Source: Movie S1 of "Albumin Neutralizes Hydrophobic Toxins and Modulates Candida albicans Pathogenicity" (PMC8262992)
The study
The authors add albumin, an abundant serum protein, to laboratory infection models of the fungus Candida albicans and ask whether it changes how the fungus interacts with human host cells.

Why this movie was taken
It is the infection condition without added albumin, to be compared with a companion movie with albumin. A confluent monolayer of human embryonic kidney cells (HEK293A) in a 24-well plate was infected with 100,000 C. albicans yeast cells per well, in medium containing propidium iodide (PI, 4 µg/ml). Brightfield appears overlaid with red fluorescence. PI enters cells that have lost membrane integrity and binds their DNA, so red marks necrotic cells. The fungus carries no stated fluorescent label. Single panel, 10x objective, Zeiss Celldiscoverer 7, 37°C and 5% CO2. One picture every 20 min over a stated 18 h; the file has 62 frames, slightly more than this predicts, and no clock is printed. Scale bar 200 µm.

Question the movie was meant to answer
Does PI staining of the kidney cells change during infection, and if so when and where in the field?

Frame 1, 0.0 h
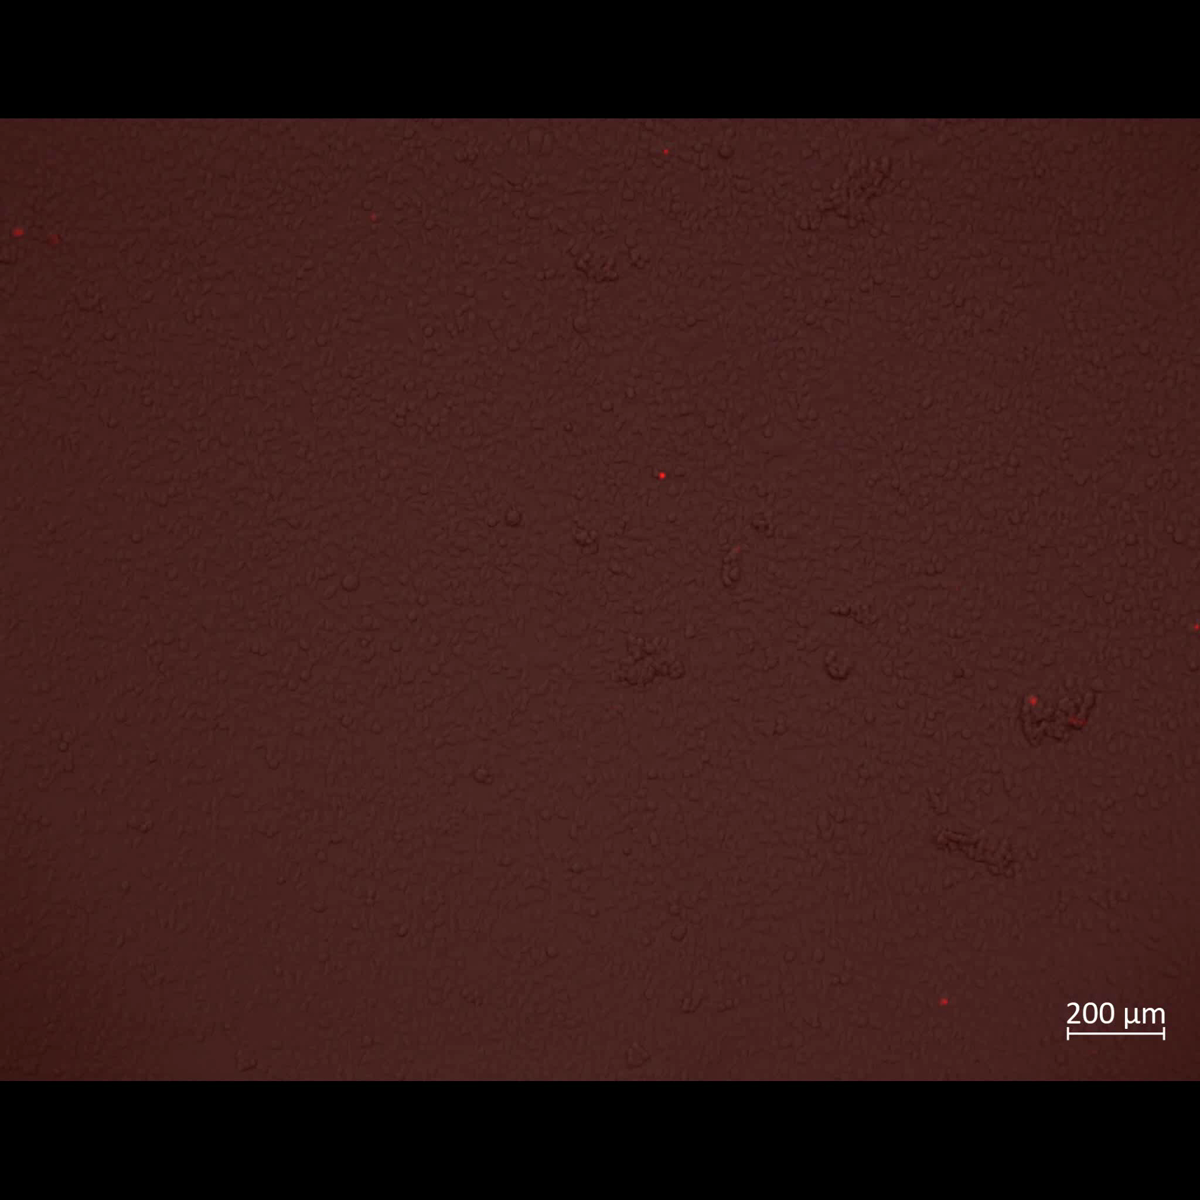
The kidney epithelial cells form a nearly continuous sheet with intact membranes, so almost none of them let PI reach their DNA. About ten PI-positive spots lie scattered across the field, a few of them on or beside clumps where cells are piled up or rounded. These are probably cells that died during culture or handling, since infection has only just begun, and they set the baseline for later death.

The other partner is C. albicans, added as yeast. The fungus is unlabelled, and its cells, about 5 µm across, cannot be told apart from the textured monolayer at this magnification; no filaments are evident yet. From other work, 37°C, CO2 and host contact push yeast to form hyphae, which adhere, invade epithelial cells and secrete candidalysin, a peptide toxin that permeabilises host membranes. Host cells may resist for hours by membrane repair; if repair fails, PI enters and the nucleus lights up. Nutrient depletion or mechanical stress from growing hyphae could also kill cells.

Without added albumin, which can bind many small molecules and peptides, this well tests how far the fungus damages the sheet. The timing and pattern of PI entry will show whether death stays local or becomes widespread, though PI alone cannot identify its cause.

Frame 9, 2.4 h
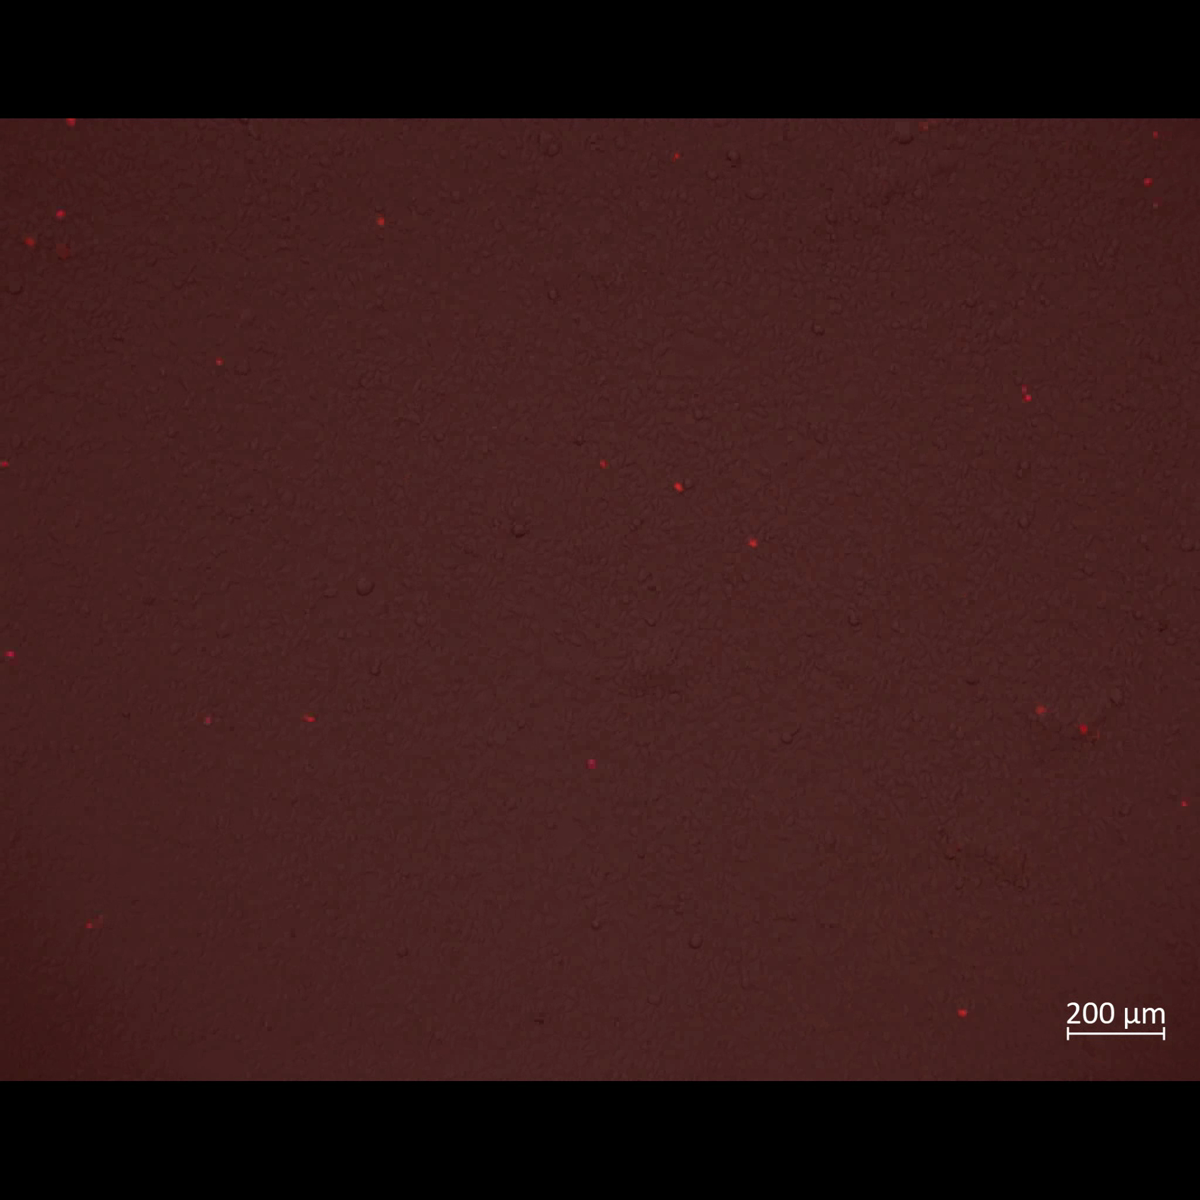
A few individual kidney cells are losing membrane integrity, while nearly all of the sheet still excludes PI. PI-positive spots rise from about ten to roughly twenty-five, with most new ones appearing after 1.5 h. They are scattered singly or in pairs, with no spreading focus, and most of the early spots persist, as expected for dead nuclei holding DNA-bound dye.

The plated dose works out to about 2,500 yeast in this field if evenly spread, so even if every new death were fungal, very few encounters would have been lethal. Yeast are probably germinating and adhering now, but no filaments can be resolved. In other epithelial infections, candidalysin damage usually follows hours of hyphal growth and invasion. These deaths could be the earliest fungal damage or ordinary losses after the medium change; position alone cannot separate them.

The piled-up clumps fade without many nuclei taking up PI, perhaps as cells settle and spread, though a focus shift could contribute because the whole sheet loses contrast.

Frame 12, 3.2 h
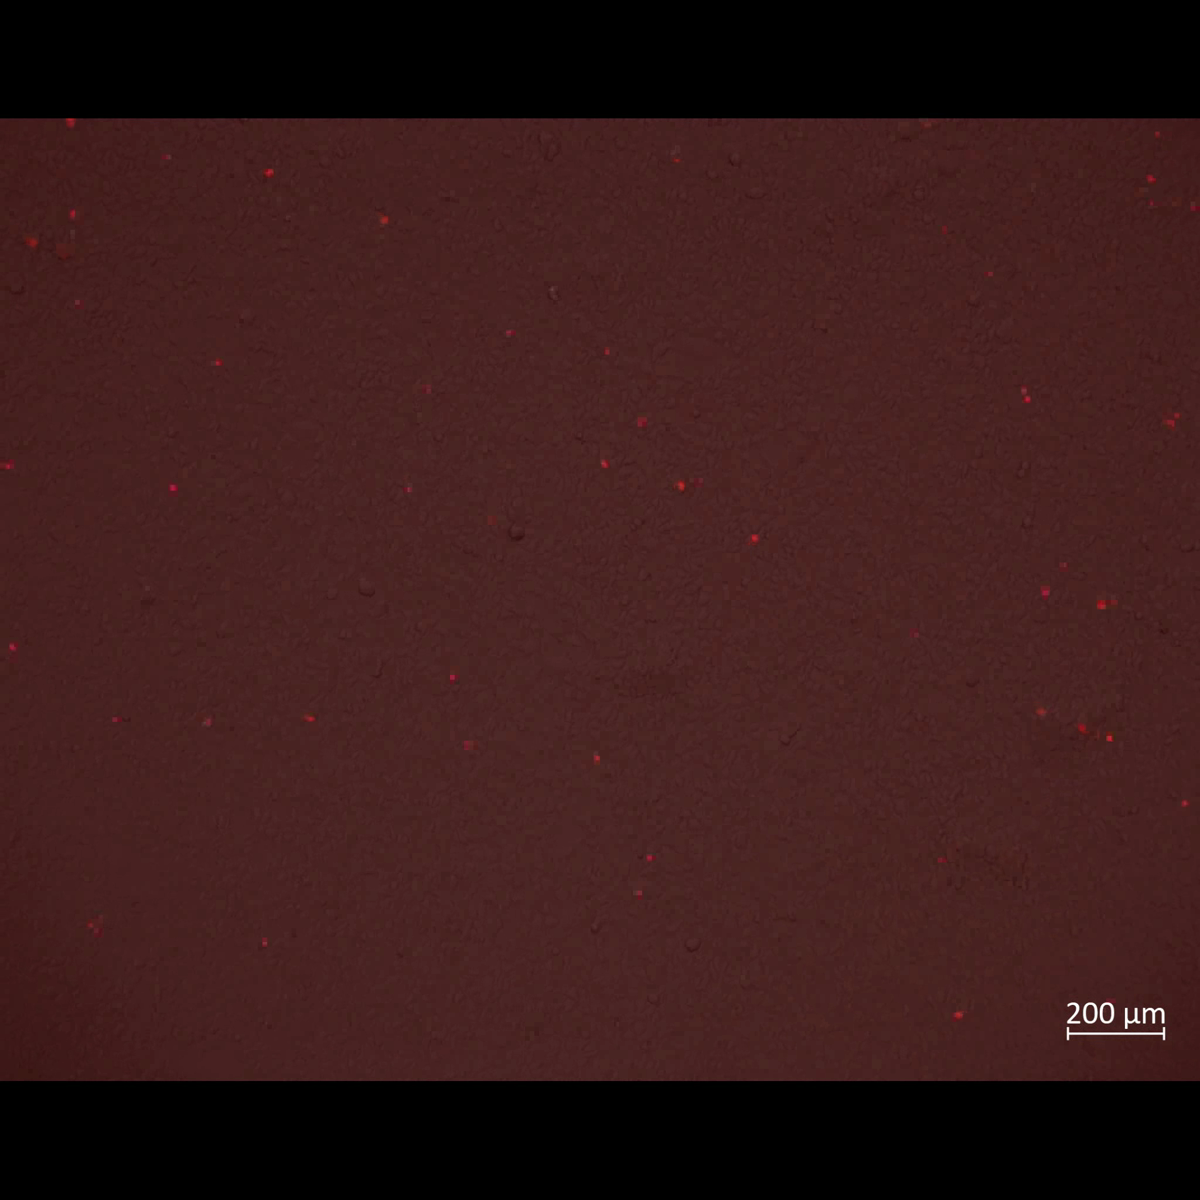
Kidney cells are losing membrane integrity faster: PI-positive spots roughly double, from about 25 to about 50, in under an hour, after the sheet needed more than two hours to gain its first fifteen or so. New spots appear at each time point, and most earlier ones remain. Some start faint and then brighten, such as the pair near the older dead cells, consistent with PI gradually filling a nucleus through a leaky membrane. The deaths stay scattered, with a few loose groups but no advancing front, and most of the sheet is still intact.

A rising rate weakens my earlier suggestion of handling losses, which should taper off. The scatter fits many separate encounters with dispersed yeast, probably now germinating and pressing on or entering host cells. Still, no filaments are resolved, candidalysin injury would be early at 3 h, and stress from the medium or imaging could also cause scattered death. The smallest, dimmest spots could even be debris or dead yeast.

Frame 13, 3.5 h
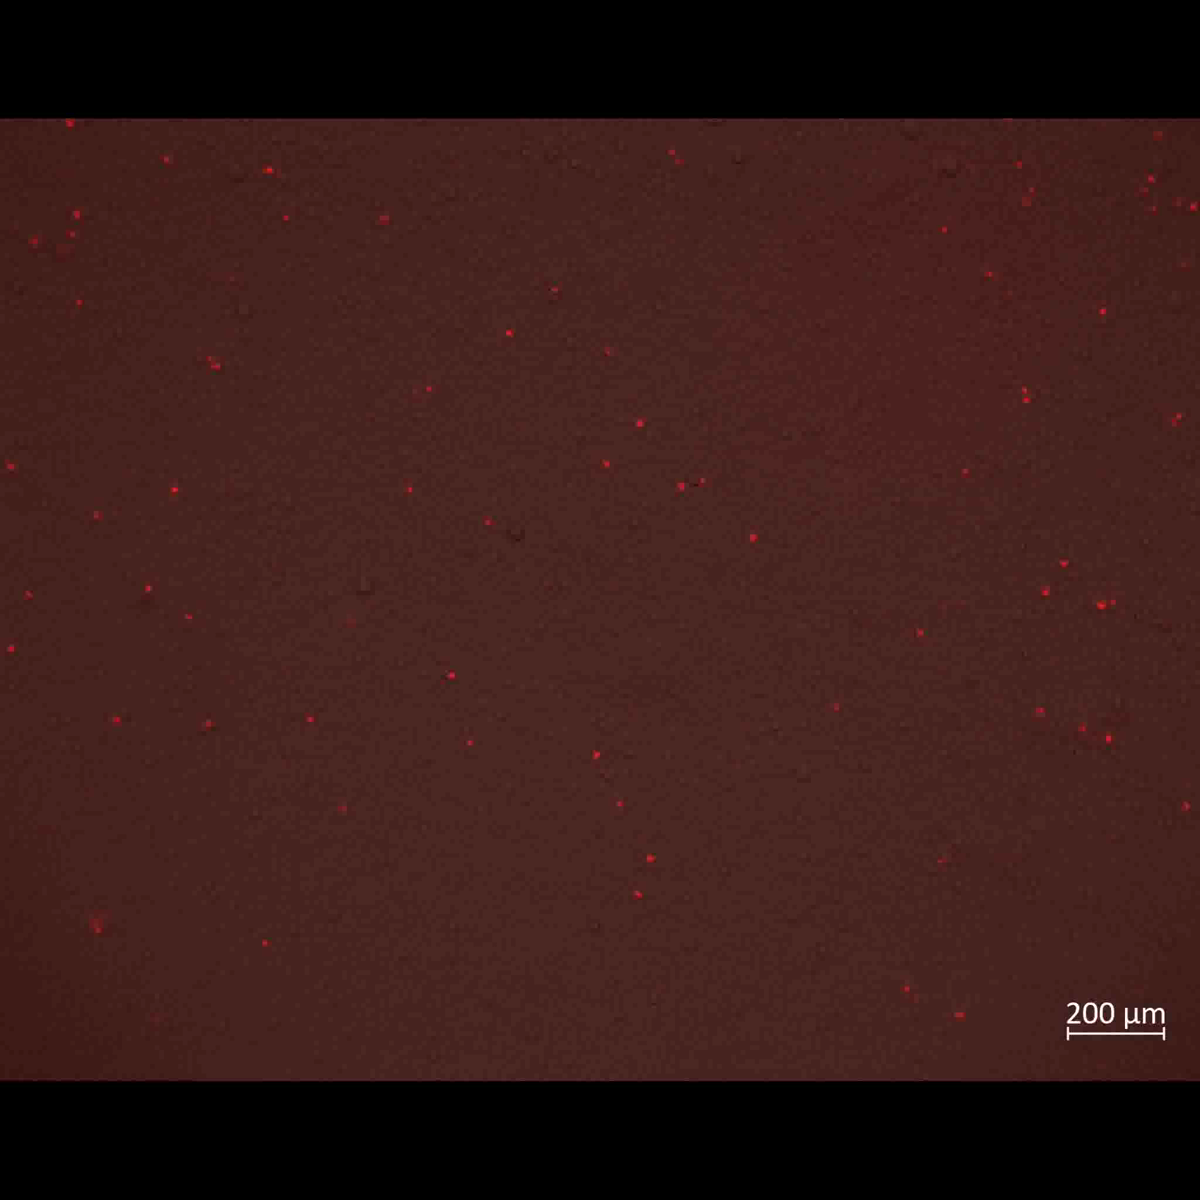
More kidney cells have lost membrane integrity: PI-positive spots climb from about 50 to roughly 70-75, continuing the rise of recent steps. The size of this single jump is not reliable, because the video re-encodes the whole picture here, brightening nuclei that were already stained and exposing dim ones. That brightening therefore need not mean more PI binding, and the death rate may not have changed. The same re-encoding blurs the cell outlines in brightfield, so early hyphae would be hard to see even if present.

Most deaths stand at separate sites, including the gaps between older ones, with no front spreading from cell to cell. About one in five already has a dead neighbour within roughly 30 µm, more than chance would give. This favours many local injuries, probably from dispersed or clumped fungi that are now germinating and pressing on or invading host cells, though no hyphae are resolved.

A confluent field this size should hold roughly 10,000 cells, so probably under 1% have died. The faint diffuse haze on one side is background, not mass PI uptake.

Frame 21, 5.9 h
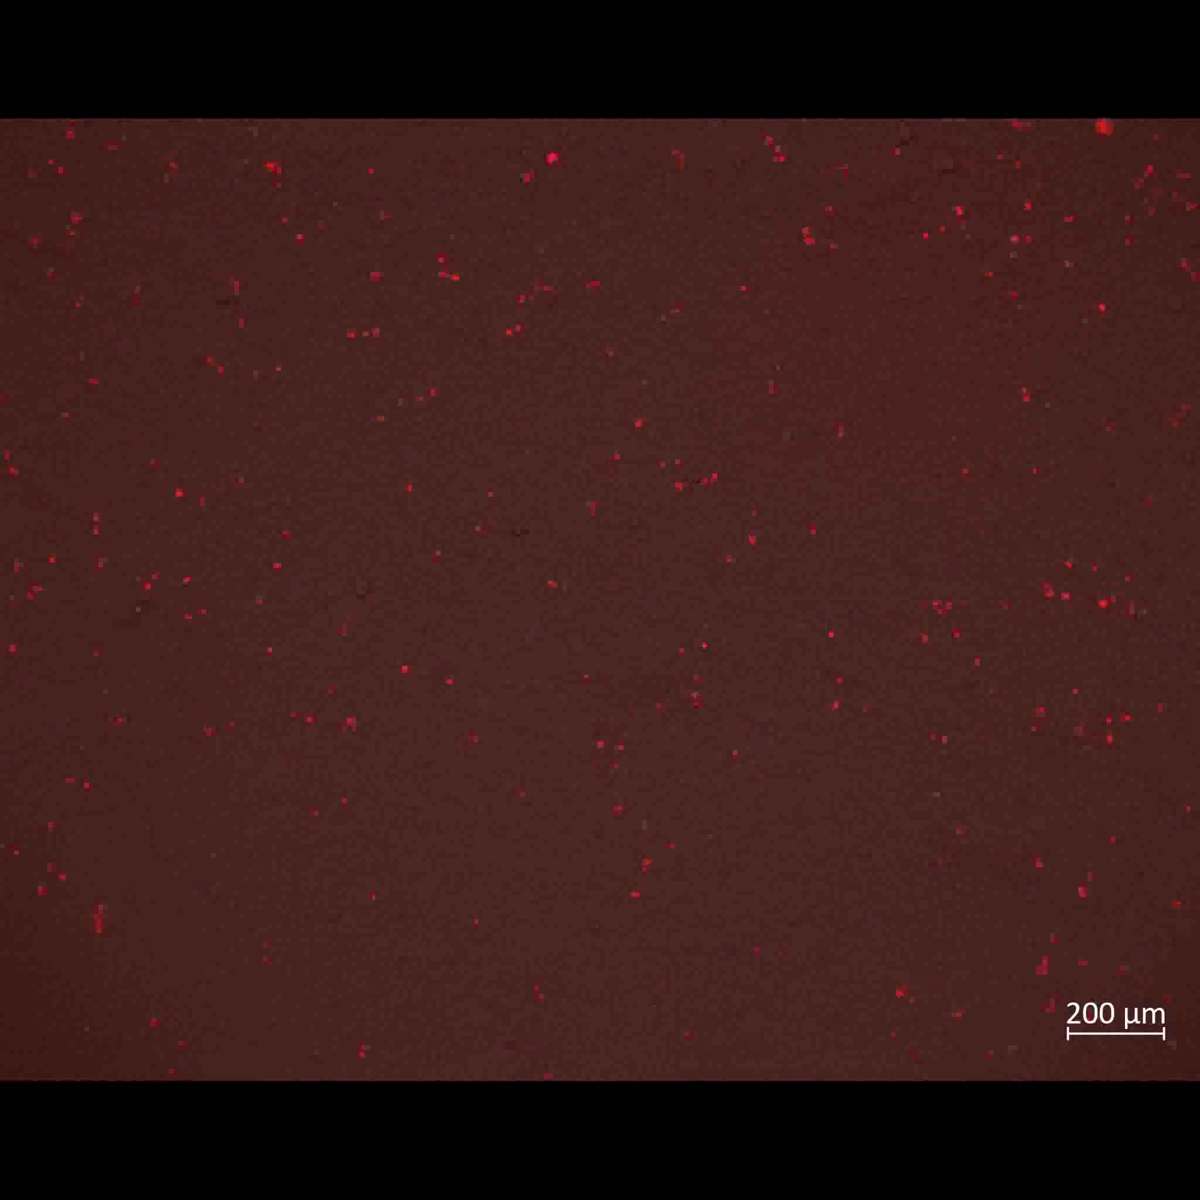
Kidney cells are now losing membrane integrity in many small neighbourhoods: PI-positive spots roughly triple, from 70-75 to about 230-250. The count climbs at nearly every step and the climb itself steepens, from about 15 new cells per step early on to more than 30 by the end. Deaths are denser along one edge and sparser in the opposite central area, but no single front crosses the sheet.

New deaths often occur within a cell or two of older ones, turning single nuclei into pairs, short rows and small clusters, as beside the dark clump near the middle, while isolated cells also go on dying. A hypha growing from one host cell into the next, releasing candidalysin along the way, would probably produce this pattern, although clustered yeast or damage passed between neighbours could too, and hyphae remain unresolved.

Perhaps 2% of the sheet is now PI-positive, still far fewer cells than the estimated 2,500 yeast, so most fungal contacts have probably not yet been lethal.

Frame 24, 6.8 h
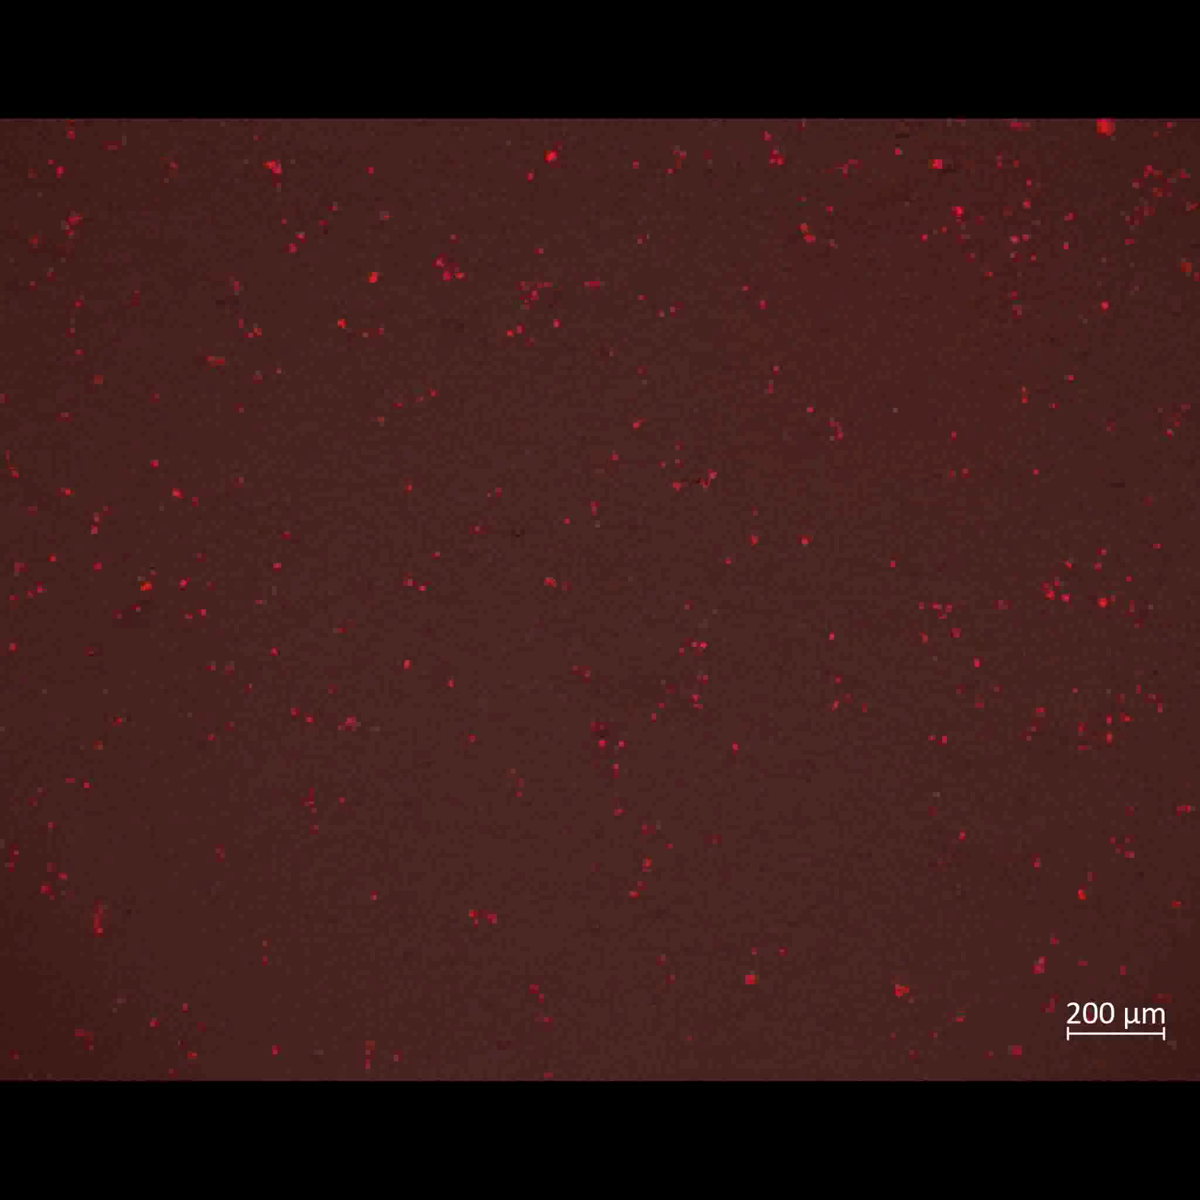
The kidney sheet keeps losing cells at dispersed sites, and existing death clusters are enlarging: PI-positive spots rise from about 230-250 to roughly 350, most appearing after 6.2 h. Nearly all earlier dead nuclei stay in place, and some faint ones brighten as more PI binds their DNA.

Several pairs and short rows gain one or two neighbours, usually about 20-25 µm away, roughly one cell width. In other work, a hypha takes about 70 min to cross one HeLa cell (PMC9246882), so a filament entering successive host cells could produce this pace, though none is resolved and neighbour-to-neighbour damage remains possible. New injury also reaches sparse tissue: in the lower centre a larger PI-positive body appears beside two nuclei that were already leaky at 5.9 h.

The gain is about 110 cells in under an hour, at least as fast as late in the last interval, but it need not be exponential. Around 3-4% of the sheet is probably dead, with no continuous front and no visible retraction of the surrounding cells.

